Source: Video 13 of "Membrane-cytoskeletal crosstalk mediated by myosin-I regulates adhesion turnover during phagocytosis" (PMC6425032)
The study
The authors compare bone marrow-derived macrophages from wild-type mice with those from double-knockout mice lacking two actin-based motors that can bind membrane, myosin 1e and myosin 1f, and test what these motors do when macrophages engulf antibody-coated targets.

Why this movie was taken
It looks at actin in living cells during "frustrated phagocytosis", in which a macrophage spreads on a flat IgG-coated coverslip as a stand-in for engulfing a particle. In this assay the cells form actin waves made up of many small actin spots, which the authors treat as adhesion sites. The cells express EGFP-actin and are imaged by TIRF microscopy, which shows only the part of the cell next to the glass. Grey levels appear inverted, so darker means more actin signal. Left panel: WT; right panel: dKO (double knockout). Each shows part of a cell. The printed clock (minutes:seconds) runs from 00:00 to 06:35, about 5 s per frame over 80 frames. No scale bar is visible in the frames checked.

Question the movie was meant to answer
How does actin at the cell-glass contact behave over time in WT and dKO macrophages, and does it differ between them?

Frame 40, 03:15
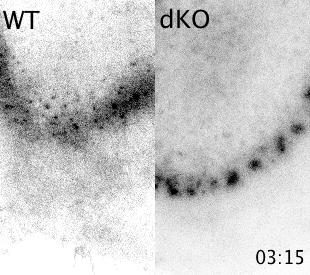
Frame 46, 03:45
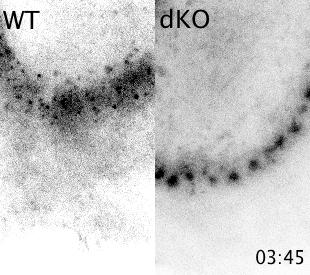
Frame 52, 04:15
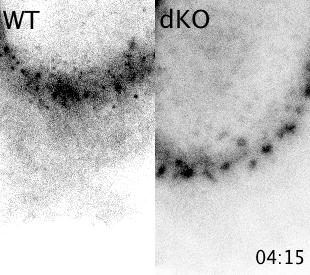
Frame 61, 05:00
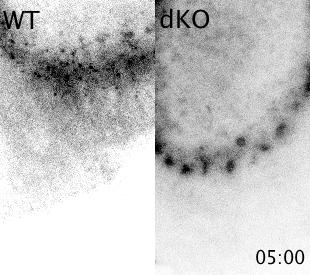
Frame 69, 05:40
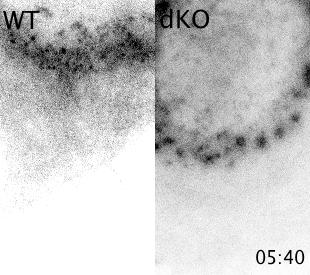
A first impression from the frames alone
A sliding dKO clump stops where it completes an evenly spaced row. Seen: one flank clump shifts steadily toward its neighbours from about 03:30 to 05:00, then stays almost still. By 05:25-05:45 it sits in a row with two clumps that held their places, and the gaps look similar by eye. Inference: the slide may be spacing correction rather than random slippage from weak tethering. Clumps might settle where membrane bending, actin monomer supply or strands linking neighbours balance. Lopsided assembly at one side of the clump could mimic travel. This goes beyond the notes, which describe the slide but not what stops it.

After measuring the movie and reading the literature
One actin clump drifts inward, merges and slows
In one knockout macrophage a bright actin clump does drift about 2 micrometres and then slow, but most of that drift is inward with the closing wave, the tidy row it joins is finished later by clumps at new sites, and nothing in two movies shows clumps correcting their spacing.

First what failed: the proposed cause, spacing correction, is not supported, and it could not be tested beyond two dKO movies. No WT track was measured, and EGFP-actin cannot separate a travelling clump from one-sided assembly.

In macrophages lacking myosin 1e and 1f, adhesion actin gathers into large clumps along a closing arc. The first reader saw one flank clump slide, stop, and complete an even row.

The slide is real, in one clump of one cell. From frames 43 to 61 it moves about 16 px (roughly 2 um) at 0.93 px per frame, then slows to 0.38, against 0.19 for an anchored clump. It does not fully stop. Most of the displacement is not along the row: about 13 px is inward, as the wave closes, and about 9 px is along the line between its neighbours. Along-row shifts of 6 px or more also occur in 10 of 19 long tracks here and 4 of 7 in Movie 16.

The row is real, with gaps of 19-22 px at frames 66-70, but the slider did not complete it. Only one of the two reference clumps held its place; the other drifted and then jumped 6 px at frames 65-66 while brightening, and the fourth clump appeared at frame 63.

As the clump moved, its lower neighbour faded. From frame 50, a moving spot plus a second, growing spot at x=281 fits better than one moving spot; before that, in frames 46-49, it does not. Two fixed spots alone fit worse mid-slide. I infer inward movement with partial merging. The paper already reports fusion and fission of dKO clumps in this movie.

For spacing correction, the clump slowed about midway between its neighbours (24 and 26 px). Against it, gap imbalance did not predict later along-row movement: r=0.04 over 34 tracks in the main movie and -0.05 over 28 in Movie 16, with similar values along a fixed circle. After a neighbour vanished, clumps moved toward the gap in 17 of 32 cases (15 of 24 here, 2 of 8 in Movie 16). A simulated 3% per frame correction gave r=0.33, so weak correction remains possible.

The hand-chosen flank is more regular than random placement, but the Movie 16 ring is not. Regular podosome rows with re-formation in place (PMC9329332) and constant model spacing without sliding (PMC9560619) are known. Figures 4, 6 and 7 show no spacing or single-slide analysis. This is one ordinary event, of a kind the source paper already reports.

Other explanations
1. Inward retraction alone, without fusion (about 12%). For: most of the displacement is inward. Against: growing second spot and smaller inward movement of both neighbours.
2. Unanchored slippage or turnover, unrelated to neighbours (about 12%). For: along-row shifts of 6 px or more are common (10 of 19 and 4 of 7 tracks). Not separable with one event.
3. Spacing correction (about 6%). For: distances to neighbours went from 32/21 px (frame 51) to 24/26 px (frame 59) and the clump then slowed. Against: imbalance of gaps did not predict later movement. Along a fixed circle: main r=0.10 (CI -0.08 to 0.28, 21 tracks, lag 5), 0.13 (-0.07 to 0.27, 17 tracks, lag 8); Movie 16 r=0.00 (-0.13 to 0.12, 31 tracks) and 0.02 (-0.19 to 0.29, 23 tracks, lag 8). That circle captures only 2.4 px of this slide, so I repeated it along the local row: main r=0.04 (-0.18 to 0.28, 34 tracks), Movie 16 r=-0.05 (-0.27 to 0.24, 28 tracks). After loss of a tracked neighbour, clumps moved toward the vacancy in 15 of 24 cases (main) and 2 of 8 (Movie 16), 17 of 32 in all. These cases share clumps and frames, and this slide is not in the list because the dying neighbour's peak shifted before it vanished. Simulated 3% per frame correction gave r=0.33 (5-95% 0.23-0.44), partly overlapping the confidence limits, so a weak response is not excluded.

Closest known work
Nearest: PMC6425032 (source, opened): fusion and fission of dKO clumps in this very movie. Left as new: only the description of one slide and its timing.
PMC9329332 (opened by keyword): regular podosome arrays on IgG discs; podosomes dissolve and re-form in place, more rarely merge. Differs: micropatterned IgG, no myosin loss.
PMC9560619 (opened by keyword): reaction-diffusion model, constant distance between spots as disc size changes; even rows without sliding.
PMC8585483 (opened by keyword): actin teeth move in a coordinated way, read as mechanical interlinking; beads, forward movement.
PMC5062568 (opened by keyword): myosin IIA-decorated filaments interconnect podosomes in dendritic cells.
PMC1779809 (opened by keyword): osteoclast spacing 750 nm to 210 nm, tighter than about 2.7 um here.
PMC13142426 (opened by keyword): Myo1e/f dKO RAW cells; no spacing or sliding in the passages read.

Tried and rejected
Fixed two-site exchange with no movement: rejected mid-slide. My earlier view that the slide ran along the row: corrected by a check. Gap regularity: flank CV 0.20 vs 0.34 for random placement, whole arc 0.35 vs 0.45 (p about 0.007), but Movie 16 not regular, 0.67 vs 0.61; frames are correlated, the flank was hand-chosen, and the average over the movie is not tied to this slide. First gap table was contaminated by clock pixels. Movie 14 kymograph unusable. Not done: WT tracking, more cells, photoactivated actin.

